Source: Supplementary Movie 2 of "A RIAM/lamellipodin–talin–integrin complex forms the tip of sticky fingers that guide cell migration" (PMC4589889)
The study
The authors use bimolecular fluorescence complementation (BiFC) in living cultured cells to look for a complex of an MRL adaptor protein (RIAM or lamellipodin), talin and integrin, and ask what it does in cell migration.

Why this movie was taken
It is part of the first description of the BiFC signal in living cells. Human U2-OS cells express RIAM fused to one half of the fluorescent protein Venus (VN-RIAM), integrin αIIbβ3 with the other half on the αIIb tail (αIIb-VCβ3), and mCherry-LifeAct, which marks filamentous actin. Venus is meant to fluoresce only where the two halves come together. Cells were plated on fibrinogen for 2 h, then filmed by spinning disk confocal microscopy (label SDCM). Three panels show the same field: left, LifeAct (grey); middle, BiFC (grey); right, overlay with LifeAct red and BiFC green. Frames are 5 s apart; the file has 13 frames and no printed clock. Scale bar 10 µm.

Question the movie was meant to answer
Where in the cell is the BiFC signal, relative to filamentous actin, and does its distribution change over time?

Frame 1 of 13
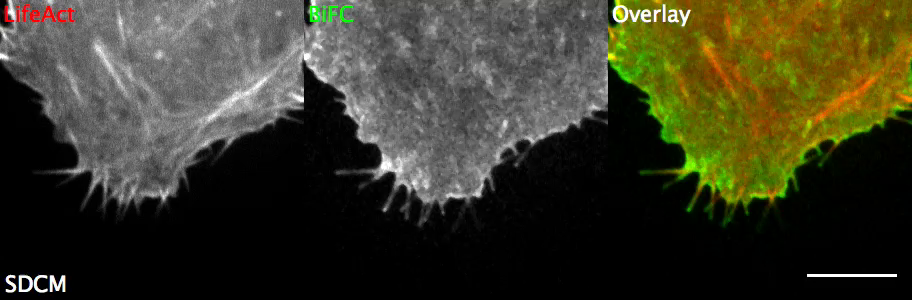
RIAM, talin and integrin form a linkage that lets a cell grip its substrate where it extends. In other work, active Rap1 brings RIAM to the membrane, RIAM brings talin, and talin binds the β3 tail and switches the integrin to its high-affinity state; RIAM also binds Ena/VASP proteins, which promote actin elongation. Here αIIbβ3 can hold fibrinogen, and Venus forms when VN-RIAM comes close to the αIIb tail, probably bridged by talin on the neighbouring β3 tail, though talin is not labelled. Because joined Venus halves rarely separate, the signal shows where complexes reside, not necessarily where they formed.

After two hours the cell is well spread. LifeAct shows stress fibres running through the cell body and a blunt corner fringed with thin actin-containing projections, either filopodia or retraction fibres; one frame cannot tell which. The complex occupies much of the membrane as a mottled layer but concentrates along the free edge, inside the projections and in patches at their bases. It does not trace the stress fibres, which stand out as LifeAct-rich in the overlay. A few short, elongated patches farther in may be adhesions. The coming frames test whether this edge pool stays put or moves with the protrusions.

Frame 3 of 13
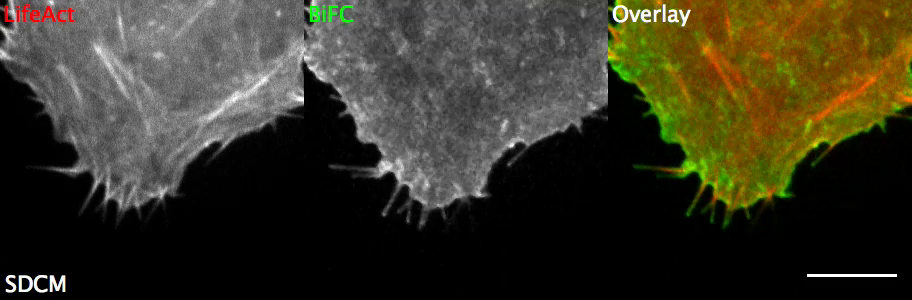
The cell is remodelling its edge while its inner actin framework holds still, and the complex moves with the edge. Over 10 s the long projection lengthens by roughly 0.7 µm from a fixed base, in both LifeAct and BiFC. Extension while the margin at its base stays put marks it as a filopodium, probably driven by actin polymerisation at its tip; a retraction fibre would lengthen as the edge withdrew. The complex reaches the far end throughout, so it is probably carried or diffuses out with the membrane, since new Venus matures too slowly to explain this. A shorter neighbour swings sideways until it lies almost parallel.

The blunt corner itself advances: the margin between its underside filopodia moves out by about half a micrometre, near 3 µm/min, so membrane is filling in between filopodia there, probably by lamellipodial actin assembly. On the opposite flank, the membrane arches beside a projection change shape and the edge smooths. The patch at the long filopodium's base persists, as does one elongated inner patch, which fits an adhesion. The finer mottle rearranges between frames, suggesting a mobile or ruffling membrane pool. Stress fibres barely change and still lack BiFC enrichment.

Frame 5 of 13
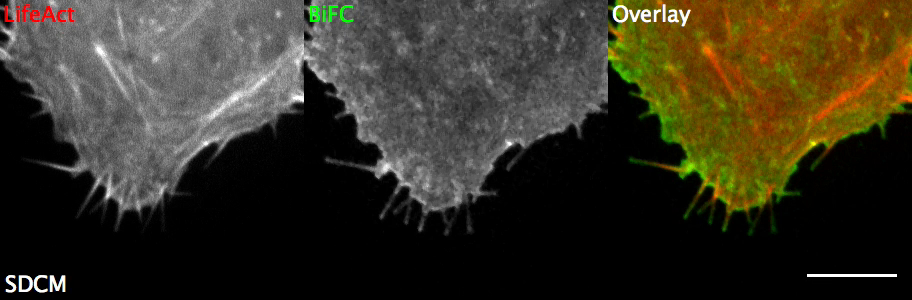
The cell keeps pushing its corner forward and rearranging its filopodia, and the complex goes with them. The underside margin advances by up to another 0.7 µm where it spans the gaps between filopodia. A sideways projection lengthens by about 0.7 µm in 10 s, near 4 µm/min, a pace polymerisation can provide. Two filopodia on the underside become clearer in both LifeAct and BiFC but gain little length, so they have more likely swung into focus than grown. In the clearer ones BiFC peaks near the tip while LifeAct fades outward, so complex is concentrated there. The paired projections on the left flank merge into one line, which keeps pivoting away from the corner. The complex stays concentrated at their base, so that pool outlasts the rearrangement.

On the opposite flank, the complex and actin condense into a bright spot near a projection's base, perhaps a small adhesion or a membrane fold. The nearby elongated inner patch fades within 5 s and is essentially gone by 10 s. That corrects my adhesion reading: adhesions usually take minutes to disassemble, and joined Venus rarely separates, so a ruffle or vesicle leaving the focal plane is likelier. Stress fibres hold still, still without matching BiFC.

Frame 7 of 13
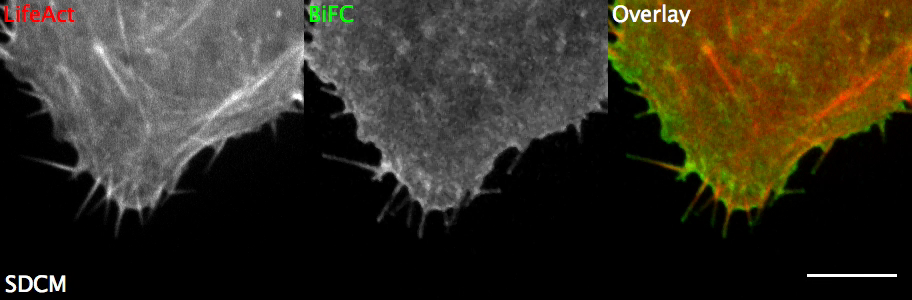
The cell now extends some filopodia while losing others, so neighbouring projections behave independently, and the corner margin, which had been advancing, pauses. One filopodium on the underside lengthens steadily by about 0.7 µm over 10 s, with LifeAct and BiFC reaching outward together, which fits polymerisation pushing membrane that already carries the complex. The sideways projection gains a little too. Beside them, one of the two underside filopodia that had just become clear sweeps toward its neighbour, dims in both channels and can no longer be told apart. It may have retracted or swung out of focus, but the steady sideways sweep makes it more likely that the two came together.

The bright spot on the opposite flank loses its BiFC peak within 5 s, so a membrane fold now seems likelier than the small adhesion I suggested. The pool at the long filopodium's base changes shape but persists, so the complex stays enriched there while its local arrangement shifts. Stress fibres remain steady, without matching BiFC.

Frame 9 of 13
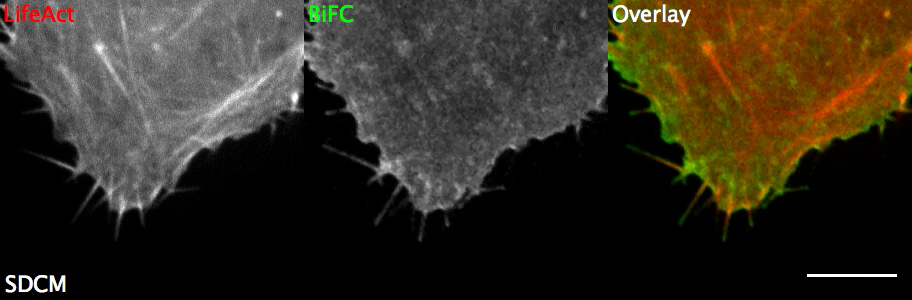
The cell loses separate filopodia along its edge while others survive and grow, and actin begins to gather at the root of a survivor. On the flank opposite the long filopodium, a projection about 3 µm long disappears within 10 s. Its shaft dims in both channels, more in BiFC, while a spot of complex stays at the unmoved tip; 5 s later only a short actin stub in line with the old shaft remains. Steady shortening would have drawn the tip inward, so the filopodium either lifted out of focus or detached and recoiled. The patch of complex beside its base is no brighter than before, so nothing shows complex being carried back there. The tip spot could be a last adhesion, but this is a guess.

At the corner, a second underside filopodium leans onto its neighbour until only one line is left, so filopodia seem to be lost partly by merging. The survivor and the sideways projection lengthen by roughly 0.3 and 0.5 µm, and LifeAct thickens at the survivor's root. The long filopodium pivots a further 8° or so at its base, where the complex remains enriched. Some coarse inner patches keep their place as finer mottle shifts, and stress-fibre shafts still lack matching BiFC.

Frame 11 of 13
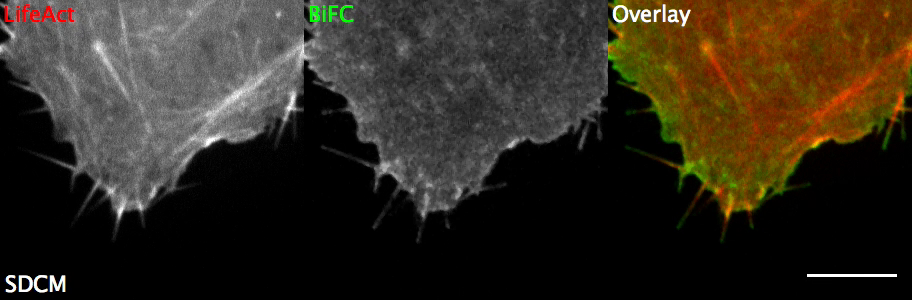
The cell shows a filopodium at a new place on the opposite flank, about 8 µm from the one that vanished, and the complex is present along it from the start. Within 5 s a shaft projecting about 3.5 µm appears at almost full length in LifeAct and BiFC, running out of an actin-rich spot that was already bright at the margin; it then barely lengthens. Growth at that rate would exceed 40 µm/min, whereas filopodial tips in myosin-10-expressing U2-OS cells elongate at a median of about 10 µm/min (PMC11527427), so it more likely swung down into the focal plane. A fainter neighbour becomes clear beside it, its complex strongest toward the tip.

Nearby, the margin pushes out by about 0.7 µm as a smooth lobe, probably a small lamellipodium. At the concave edge where the earlier projection was lost, LifeAct and BiFC flare together, at the same spot that flared and faded before, which again suggests a membrane fold. At the corner, the roots of the surviving filopodia thicken with actin, and complex gathers at the same roots relative to the dimming cell body, perhaps adhesions forming where filopodia meet the edge. The short projections at the long filopodium's base regroup into one downward-pointing process, rich in complex. Most corner filopodia gain less than half a micrometre, and stress-fibre shafts remain without matching BiFC.

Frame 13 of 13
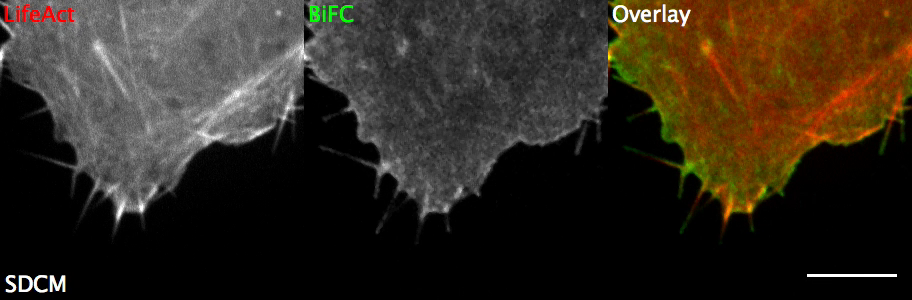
The cell spreads the small lobe into a smoother lamellipodium-like edge and folds a corner filopodium against its margin. LifeAct rises by about three quarters along the side of the lobe nearest the new filopodium, absorbing the short projections there, and by 10 s an actin-rich line runs inward from its notch, perhaps a ruffle or new arc. BiFC along this edge stays close to its earlier level, and the bright concave patch fades, so complex density need not track actin density.

The sideways corner filopodium swings toward the flank: its tilt, only slight at first, steepens until at 5 s the shaft is seen at about 27° in BiFC and nearly 50° in LifeAct, then no separate shaft remains. Both channels still show it at 5 s, so actin is not lost first; the offset fits LifeAct being exposed after BiFC while the filopodium moves. It probably lay down against the margin, carrying its complex with it.

At the corner, the surviving filopodia stand on thick actin roots where complex is also concentrated. Complex likewise stands out at the bright inner end of one stress fibre, about twice the surrounding level, possibly an adhesion, although its shaft is not enriched. The complex therefore persists at edges and in filopodia while its local pattern shifts.

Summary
RIAM recruits talin, which activates integrin, so a complex of the three could couple a moving edge to fibrinogen. BiFC reports RIAM close to αIIbβ3; talin is unlabelled. Joined Venus rarely separates (PMC11274695), so the movie follows where complexes reside, not their assembly.

At 0 s the spread cell carries complex as a mottled membrane layer, enriched along its free edge, in filopodia and at their bases. Over 60 s the thick stress fibres barely change while the edge remodels. The blunt corner's underside advances by about 1 µm in the first 20 s, then pauses. The long filopodium grows by about 2 µm and swings through roughly 25°, mostly in the first 40 s. Other corner filopodia lengthen while neighbours sweep together and merge, or, by 60 s, fold against the margin; actin and complex gather at the survivors' roots from about 40 s. On the opposite flank a projection disappears by 40 s and another, about 8 µm away, appears almost full length by 45 s, probably by moving into focus. A smooth lobe nearby advances by 50 s and gains actin by 60 s. Inner BiFC falls steadily to 57% while LifeAct loses only 5%, probably through bleaching, so loss of complex cannot be inferred.

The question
The complex lies along the cell edge and through filopodia, overlapping peripheral actin, with weaker mottle across the body. The edge carries about 1.5 times the cell-body BiFC in every frame, whereas LifeAct there is lower than in the body. BiFC does not follow stress-fibre shafts, although a patch at one fibre's inner end stands out increasingly late in the movie. In the long-lived filopodia complex relative to LifeAct is about 3 to 9 times higher in the outer third than near the base.

The distribution does change: complex moves with extending, swinging and merging filopodia and gathers at their roots, while overall edge enrichment stays constant (frames 1–13). The movie therefore answers location clearly but dynamics only partly. One focal plane, 5 s sampling and no membrane marker leave true enrichment, focus changes and folds unresolved, and stable Venus hides assembly and disassembly.

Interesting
First, complex is enriched toward filopodium ends. Thinning actin explains part of the ratio, but BiFC itself often rises near the tip, so I am fairly sure of the pattern. In the companion TIRF movies BiFC forms bright tip spots, with talin but little vinculin there, and a ligand-binding mutant integrin still gives BiFC in protrusions, so the signal need not mean the tip grips fibrinogen. In other work on U2-OS filopodia, RIAM itself is spread evenly (PMC10022686) while active β1 integrin gathers at tips (PMC8456781), which would fit tip enrichment of the complex rather than of RIAM. A membrane marker and a talin-binding-deficient RIAM would test it.

Second, filopodia swing from their bases and some end by merging or lying against the edge. The long one turns at roughly 0.6°/s, similar to the 0.4 ± 0.4°/s reported for free filopodial tips, attributed to actin twisting (PMC8960877). I am sure of the swinging, not of its cause. Simultaneous two-channel z-stacks would also remove the lag between channels.

Third, actin and complex do not always rise together: the lobe's margin gains actin by 60 s with little BiFC rise, while filopodial roots gain both. Actin assembly in the lobe may not need more complex, or new complexes may be invisible because Venus matures slowly. Fluorescently tagged RIAM and integrin, with a membrane marker and an Arp2/3 inhibitor, could distinguish these explanations.

